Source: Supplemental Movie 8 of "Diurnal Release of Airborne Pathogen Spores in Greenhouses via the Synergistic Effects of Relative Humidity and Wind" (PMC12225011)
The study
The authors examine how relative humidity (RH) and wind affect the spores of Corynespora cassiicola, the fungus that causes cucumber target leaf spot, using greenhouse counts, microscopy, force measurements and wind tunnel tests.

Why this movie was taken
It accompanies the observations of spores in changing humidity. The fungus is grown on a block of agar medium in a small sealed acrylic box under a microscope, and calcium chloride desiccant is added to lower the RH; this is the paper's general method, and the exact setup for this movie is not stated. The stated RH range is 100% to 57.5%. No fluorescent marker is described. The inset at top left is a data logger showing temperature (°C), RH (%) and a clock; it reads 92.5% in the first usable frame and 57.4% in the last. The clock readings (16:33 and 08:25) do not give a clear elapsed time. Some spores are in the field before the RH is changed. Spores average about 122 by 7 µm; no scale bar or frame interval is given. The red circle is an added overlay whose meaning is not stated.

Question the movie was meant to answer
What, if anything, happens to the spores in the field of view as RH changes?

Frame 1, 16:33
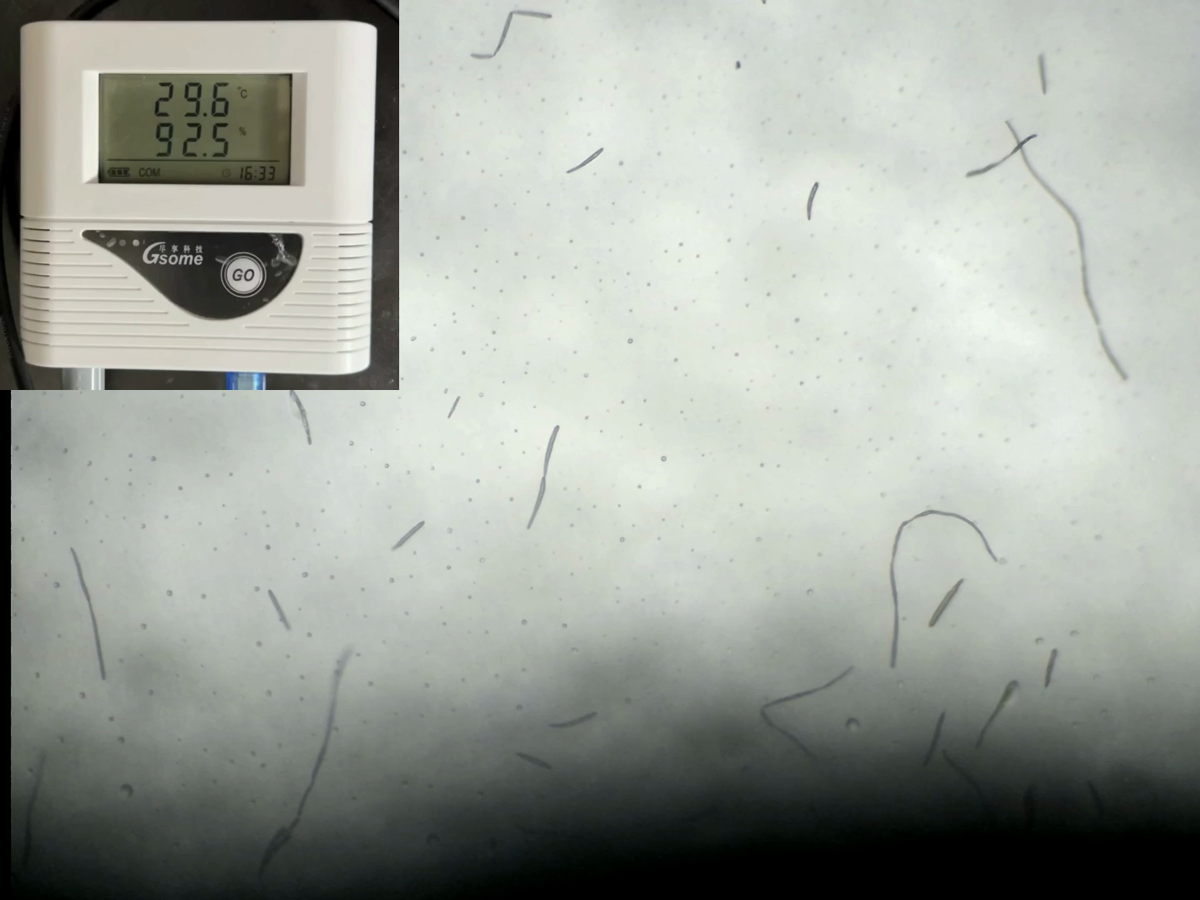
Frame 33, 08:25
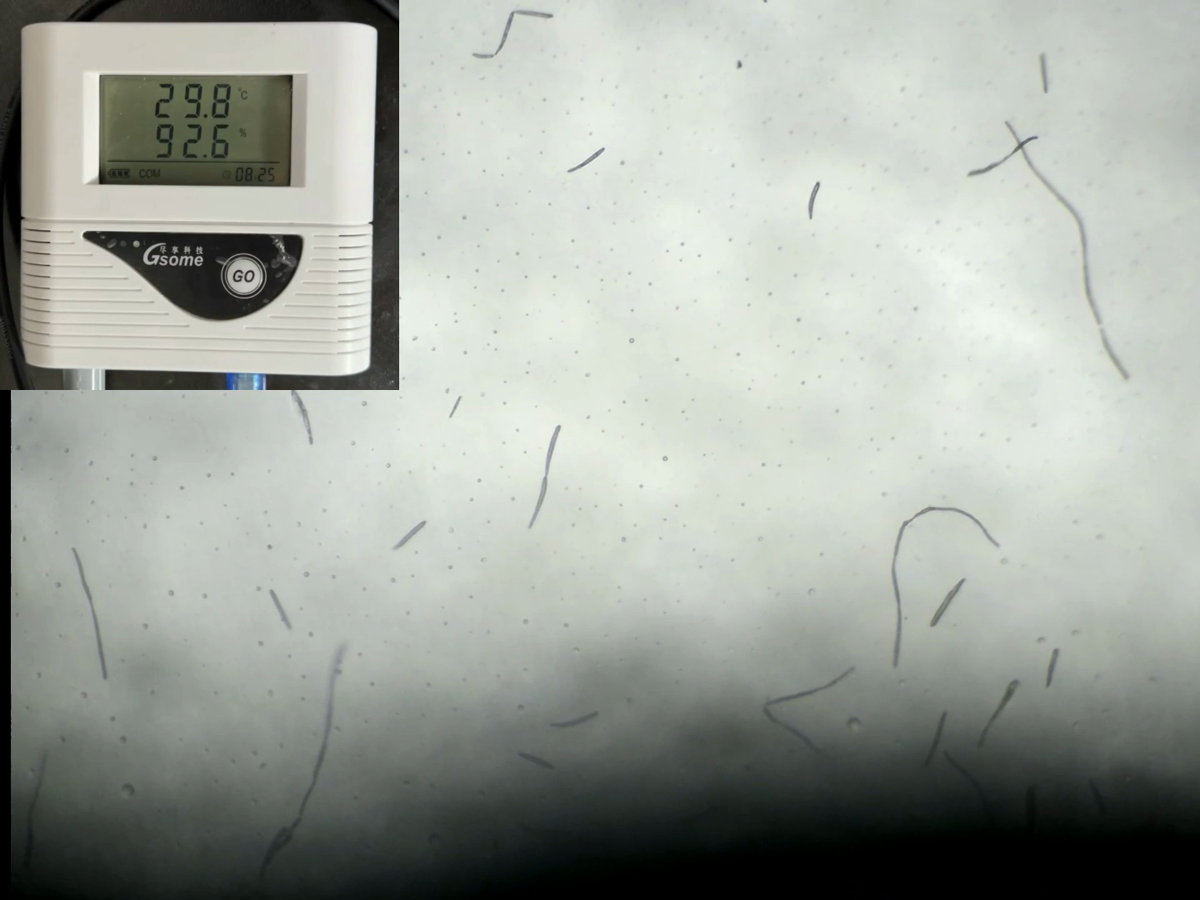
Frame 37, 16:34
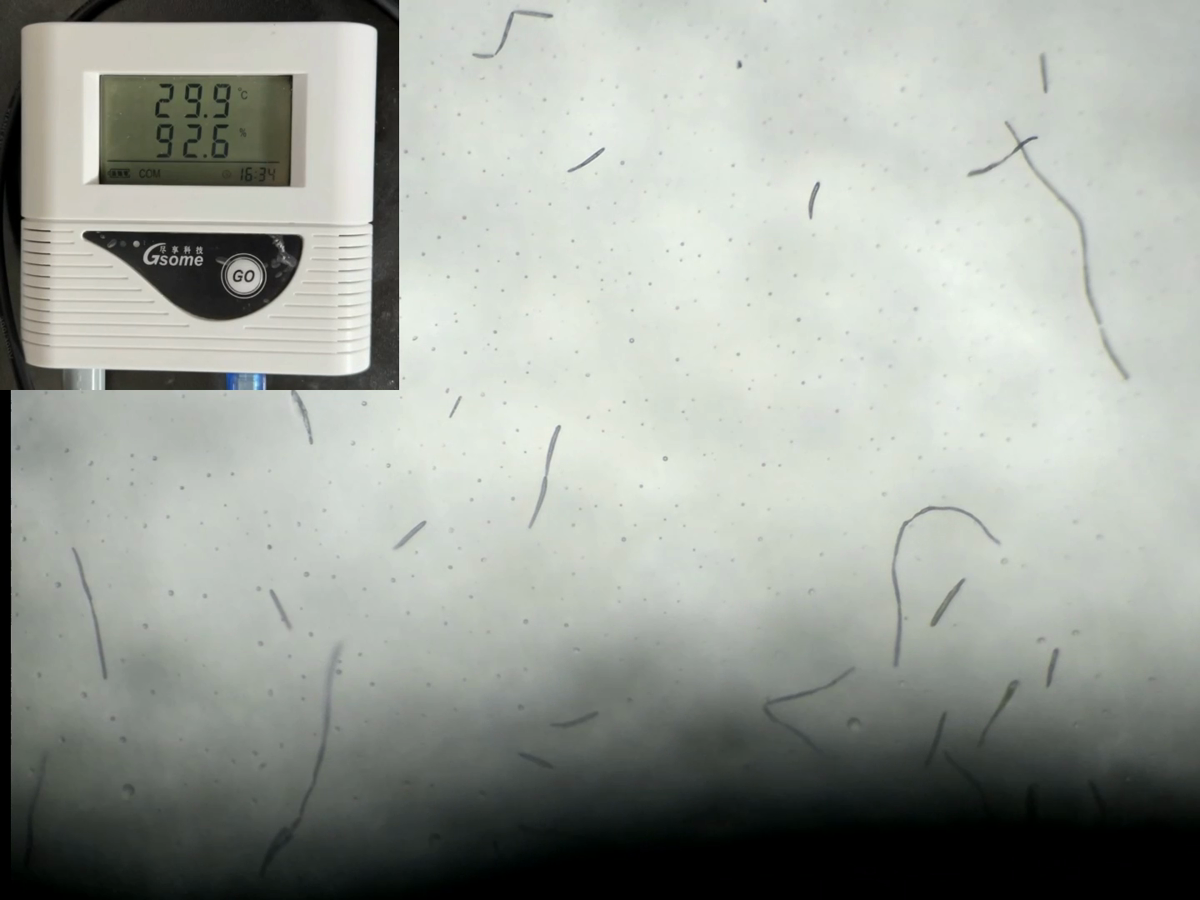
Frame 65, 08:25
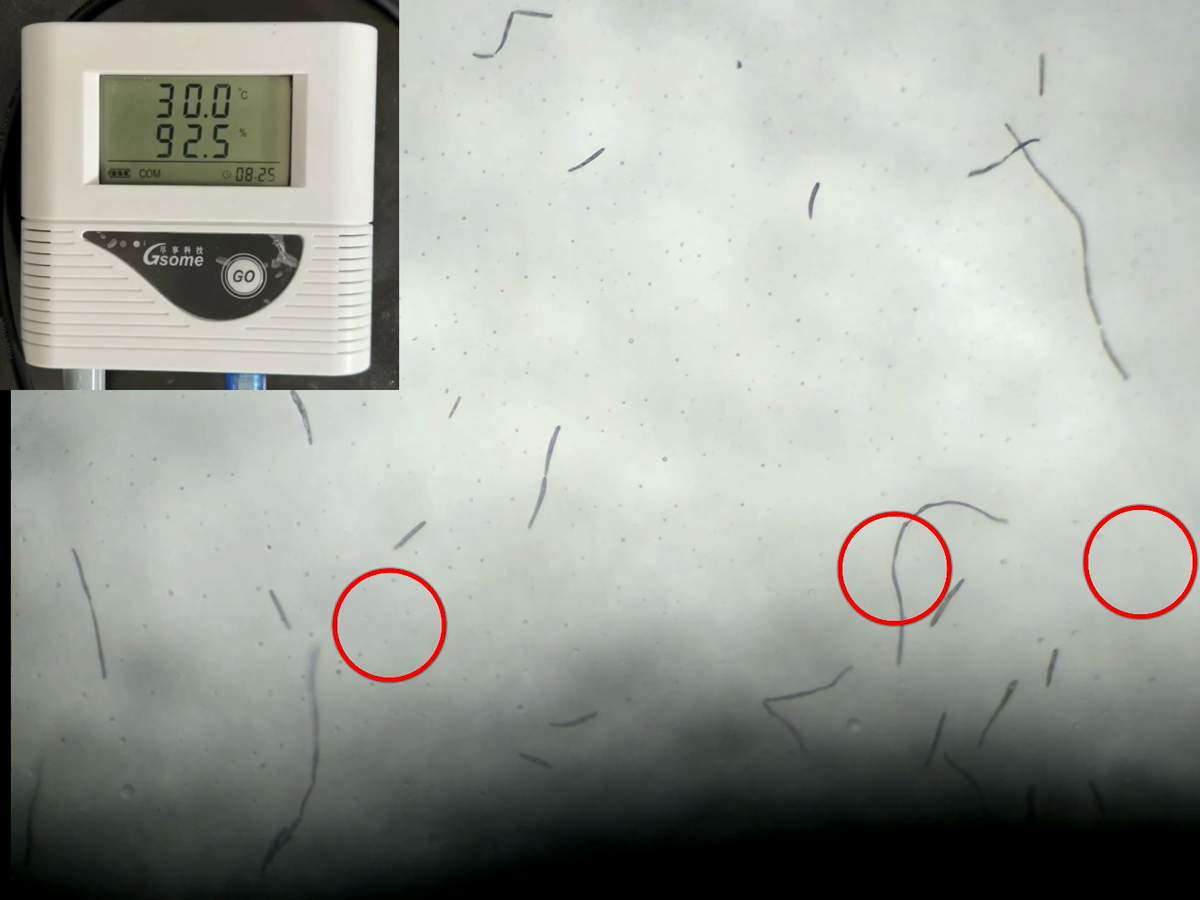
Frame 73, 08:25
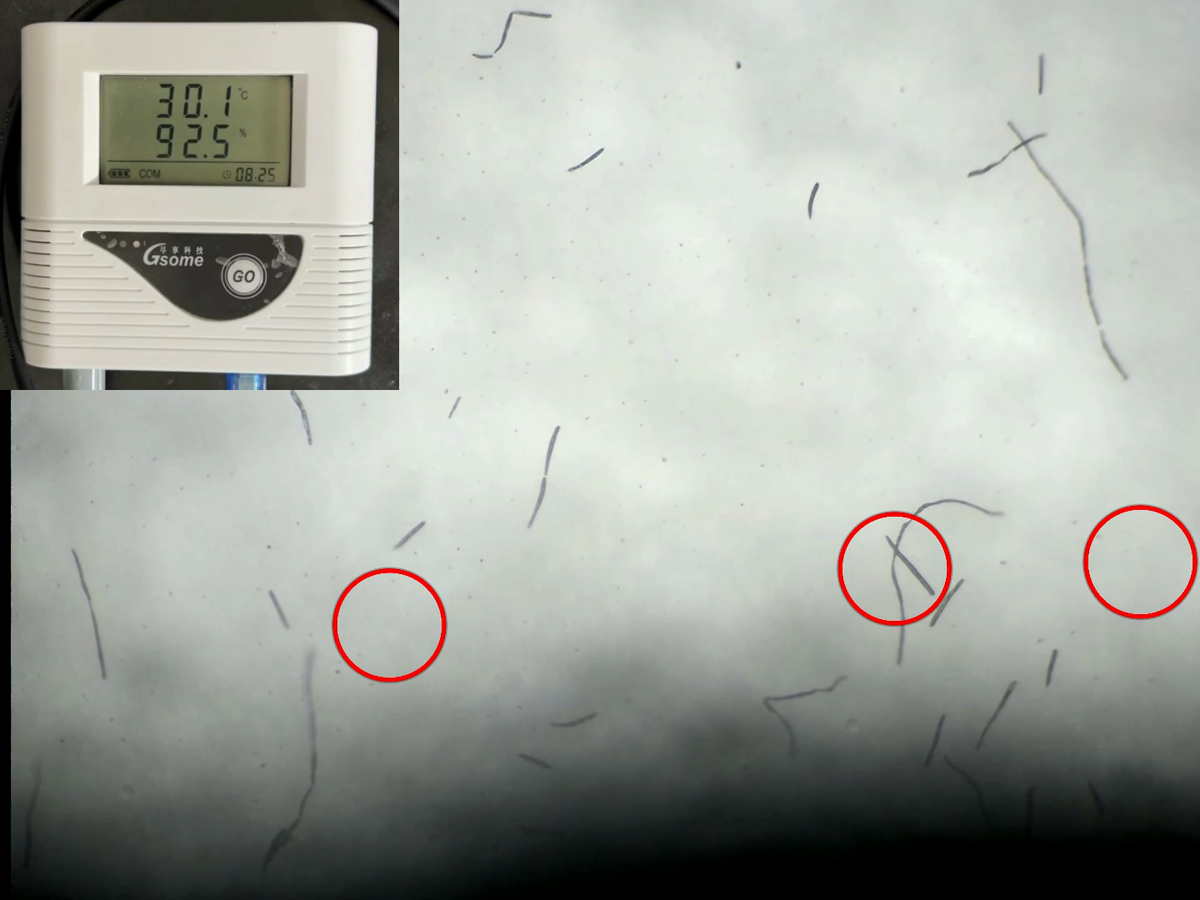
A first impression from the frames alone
First conidia land as the tiny droplets vanish, before the logger registers drying. The close-ups show many dots at frames 1 to 37, fewer at 53, and few by 73, while RH reads 92.5 to 92.6%. At the observed clock pace this is well under a minute. The first landing falls in this window and two more follow by frame 158, at RH still near 92%. Established knowledge: small liquid droplets evaporate below saturation, so they can disappear at constant 92.5% RH, especially as temperature rises from 29.6 to 30.1 °C. Inference: loss of liquid water films or bridges, rather than a bulk RH threshold, may open the first release window. Ripe conidia falling by chance remain possible.

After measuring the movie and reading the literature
First spores appear as condensation-like dots vanish
In one movie, three new spores appeared during and just after the disappearance of tiny droplets, probably condensed water, while the humidity meter still read about 92%; local drying or slight warming that the meter missed is the likeliest reason, but the cause was not tested and losing the droplets is not shown to set spores free.

What is missing comes first. No humid control with droplets kept, no dry-start control of this fungus with release, and no sensor at the colony exists in these movies, so the cause cannot be tested. What follows is timing in one movie.

The field opens peppered with several hundred dark dots. In 235 tracked dots contrast is steady to about frame 41, falls to 76% at frame 65, 42% at 69 and 19% by 125; 134 of 235 pass half depth in one 4-frame step. Static spores stay sharp through the main loss, and a later refocus does not restore the dots. Two other movies of the fungus show clear droplets that evaporate, so calling the dots water is a good inference, not a measurement.

One of three early spores, across the hook stem, appears in that same step. The others come 32 and 56 frames later, the last just after a refocus. The meter reads 92.5% to frame 73 and about 92.1% at 125. The observation is therefore real, at about 100 frames per minute of logger clock; 08:25 is most likely the date.

The proposed cause does not follow. The V-shaped filament changes shape over the same frames, which suggests that the fungus itself is drying. The meter need not describe the colony: in Fig 2F droplets persist at a labelled 83.1% RH, here they vanish at 92.5%. Local drying, by desiccant or slight warming, would explain both droplets and spores. Against the desiccant version, temperature rose 0.5 °C at steady RH, so vapour at the meter was increasing, not falling.

Other movies speak against droplet loss as trigger. In S1 the junction parts more than 100 frames after the droplets go. In S3 they go with no release. In S4 and S5, other species, spores separate with no obvious droplets.

Three arrivals against 0.4 expected is a weak, post hoc excess, and the humid baseline is too short to count. Abrupt field jumps at 37, 69 and 73 allow handling or a hidden cut, and meter and field are separate overlays.

The paper shows the droplets without discussing them in the passages found, credits falling RH, and says some spores were mature and fell by themselves. It reports no release at 84.2%, which sits awkwardly with landings near 92% unless the reading is not local or these were ripe spores. PMC8478286, opened, already records airborne spores at 95 ± 5% RH. What is left as new is a small timing detail, and a caution that this meter may not describe the air at the colony.

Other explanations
1. Loss of liquid films or bridges itself opens release (about 10%). For: 1 of 3 arrivals shares the step of the dot collapse; in S1 a droplet on the spore near the junction vanishes before separation. Against: the other 2 of 3 arrivals come later; in S1 the break follows more than 100 frames later; in S3 droplets go with 0 releases; in S4 and S5 other species release with no visible droplets. No droplet is seen at the source junction of any landed spore.
2. Mechanical disturbance from handling or focusing (about 12%). For: field jumps at 37, 69, 73; refocus at 113-125 with an arrival at 125. Against: the refocus within 601-649 brought no arrival found between 541 and about 1185.
3. Ripe spores falling by chance (about 13%). For: three events; the S8 legend says some spores were mature and fell by themselves. Against: 3 in 60 frames against 0.4 expected, post hoc.
4. Editing, a hidden cut or loose alignment of meter and field (about 10% as the main reason). For: jumps and simultaneous dot loss; the field goes black while the inset runs on. Against: the order dots then meter decline needs no cut.
Defocus of the dots is rejected for the main drop.

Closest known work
Nearest opened: PMC12225011 (source; sections, Figs 2 and 3, supplement). Same fungus, box and release on drying, droplets visible in Fig 2F; it credits RH fall or maturity and does not discuss droplet loss. Left as new: only the timing, in one movie, of three arrivals during and just after dot loss while the meter read about 92%. PMC8478286 (passages opened): airborne C. cassiicola from infected cucumber in chambers at 95 ± 5% RH, so release in humid air is already on record; no microscopy or droplets. Seen only as titles and openings: PMC9687187 (sporulation), PMC3807045 (microscopic leaf wetness), PMC6303758 (moss spore release and humidity). Drying-driven twisting and gas-phase discharge is established, cited by the source as refs 28-29, which I did not open. Seven searches of openly licensed titles and abstracts found nothing linking loss of visible condensate to conidium release.

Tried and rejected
Dots as a focus effect: rejected for the main drop. Size-dependent evaporation: no effect of dot depth on half-time at 4-frame resolution, so no evaporation-law test. A first full-frame count returned nothing, replaced by a check. The jump list in a check indexed frames instead of rows and is labelled 40 frames early; discarded in favour of a check. Hook-tip tracking in a check is spoiled by the circle from frame 61. The automatic arrival list is contaminated by circles; arrivals were read by eye from checks, with times good to a few sampled frames only. The earlier idea that inset darkening marks each release was dropped: darkening at 201-225 has no prompt arrival.

